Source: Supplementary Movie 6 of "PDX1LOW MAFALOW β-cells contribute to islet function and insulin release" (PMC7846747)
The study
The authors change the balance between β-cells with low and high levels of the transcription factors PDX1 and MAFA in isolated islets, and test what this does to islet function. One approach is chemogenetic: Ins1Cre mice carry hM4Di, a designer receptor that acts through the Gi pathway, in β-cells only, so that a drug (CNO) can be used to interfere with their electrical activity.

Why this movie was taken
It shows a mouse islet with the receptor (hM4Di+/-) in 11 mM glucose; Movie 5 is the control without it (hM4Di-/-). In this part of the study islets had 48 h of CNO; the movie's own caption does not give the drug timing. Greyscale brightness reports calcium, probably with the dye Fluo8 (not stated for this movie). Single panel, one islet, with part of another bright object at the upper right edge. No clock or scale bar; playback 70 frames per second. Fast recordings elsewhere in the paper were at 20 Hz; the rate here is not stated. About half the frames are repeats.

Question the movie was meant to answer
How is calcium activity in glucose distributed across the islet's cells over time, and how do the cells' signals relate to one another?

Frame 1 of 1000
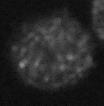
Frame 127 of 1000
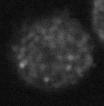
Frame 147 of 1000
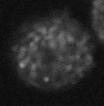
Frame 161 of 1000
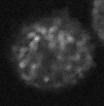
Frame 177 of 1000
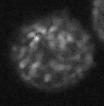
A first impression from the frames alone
A single cell switches on at nearly even, slowly lengthening intervals, regardless of the islet's shared activity. Seen: this cell is already on at frame 1, then turns on near frames 95, 249, 399, 567, 745 and 929. The intervals are about 154, 150, 168, 178 and 184 frames, and most on-periods last roughly 40 to 60 frames. The notes call it silent through the shared rise, but that rise simply falls in one of its off periods. The rhythm continues through the broad early phases, the long quiet of the upper cells and the late recovery. Its adjacent outer cell is often out of step with it. Established: β-cells have intrinsic slow (metabolic) oscillators that coupling normally entrains. Inference: this may be an uncoupled β-cell showing its own slow clock, or an α- or δ-cell. The early period is close to twice the roughly 76-frame oscillation of the receptor-negative islet, which may be chance.

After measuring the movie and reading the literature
One islet cell keeps its own calcium beat
In one islet whose cells have largely stopped working in unison, one cell switches its calcium on and off six times at fairly even intervals, unrelated on average to the rest of the islet.

What cannot be tested comes first. The movie has no clock, no cell marker and no test of coupling, and there is one islet per genotype. The cell's type, its real period and the reason it is out of step are therefore inference.

What is seen is clear. Just right of centre, a compact spot rises in about 8-10 frames to a plateau, stays up for 41-64 frames and falls back, six times after an initial on-period [8, 20]. Onsets come at 88, 249, 393, 570, 744 and 926; the five intervals average 167 frames with CV 0.09 [12], whatever threshold is used [38]. The light comes from the same place each time; drift and saturation are excluded [20, 37]. The first reader's list is right.

Over the whole movie the cell is unrelated to the rest of the islet (r = 0.055, p = 0.86) [20]. It is off when the upper cells rise together near frame 150 [12]. Median pairwise correlation is 0.21 in this islet and 0.97 in the receptor-negative one [19].

Several measurements limit the claim. The regularity was found by choosing the best cell; corrected for 20 cells, p is 0.0008, 0.022 or 0.065 depending on the assumed refractory time [25]. Lengthening rests on five intervals (p = 0.10) [12]. One interval, ending at 393 just after a shared upstroke, is short (144 against 173 +/- 9 for the other four), so an influence of the islet cannot be excluded [38]. I first thought the outer neighbour was coupled to it late in the movie; that did not survive correction for all cells (p = 0.64-0.98) and depends on the window [38]. Other cells of this islet also keep their own, less even rates [12].

No regular independent cell appears in 3 of 3 comparable movies [19]. The receptor-negative islet does have one partly free-running, irregular cell (CV 0.46) [37], so some independence does not need the receptor.

The best explanation is a weakly coupled β-cell on its own bursting cycle; an α- or δ-cell is possible. Lower Gjd2 mRNA in such islets [40] fits, but was not measured here. A slow metabolic clock is not supported: at the paper's general 20 Hz [21], unverified here, the period would be about 8 s, in the fast electrical range [34].

The paper reports lost connectivity and calls the movie 'more stochastic' [13], with summaries only [14, 31]. Islets lacking Cx36 coupling are the nearest known case [32]. What is left is small: one cell in one islet described as stochastic is in fact fairly regular.

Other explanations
1. α- or δ-cell outside the β-cell network (about 25%). For: ignores the shared rise. Against: long square plateaus resemble the β-cell plateaus of the control movies [25]. Untested; no marker.
2. β-cell coupled to a small out-of-plane group, so not a single-cell clock (about 20%, overlaps the best explanation). Single-plane imaging cannot exclude it. A link with the visible neighbour is not significant after correction (p = 0.64-0.98) [38]; the surroundings hardly step with it [25].
3. Chance regularity after picking the best of about 20 cells (about 10-15%): p = 0.0008, 0.022 or 0.065 by assumed refractory time [25].
4. Artefact of drift, repeats, saturation or two cells at one site (under 2%) [20, 37].
5. Subharmonic of the control's 76-frame rhythm: ratio 2.2, different islet, rate not stated; no support [12, 19].

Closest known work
Nearest, opened in passages: PMC10803032. Islets without Cx36 coupling lose synchrony, and intrinsic dynamics differ between β-cells. Same principle; different manipulation and network measures rather than one cell's intervals.
PMC7846747 (source, opened in passages): same genotype, desynchronisation described as 'stochastic'.
PMC8289414 (opened in passages): Robo βKO islets keep β-cell oscillations but areas lose synchrony, in vivo.
PMC8021717 (opened in passages): fast (2-15 s) and slow (5-15 min) oscillations; used for time scale.
PMC3405138 (abstract only): reduced Cx36 lowers Ca2+ synchrony in MIN6 cells.
PMC6842028 not in the open collection [35].
Left as new: only that one cell in one hM4Di+/- islet described as stochastic is measurably regular.

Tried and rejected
Drift, saturation, repeats and different cells at one site: rejected [20, 37]. Lengthening: not significant [12]. Period doubling of the control: ratio 2.2 [12, 19]. Coupling to the outer neighbour: r = 0.50 in a chosen window looked strong (none of 235 shifts as large [20]) but fails correction for 35 cells and depends on the window [38]; withdrawn. Resetting by the big shared rise: interval 161 spans it, ordinary; interval ending 393 is short, one event [38]. Real-time calibration from the figures: not trustworthy, dropped. Positive control: the same kind of detector finds the 76-frame rhythm of Movie 5 at CV 0.03 [19].

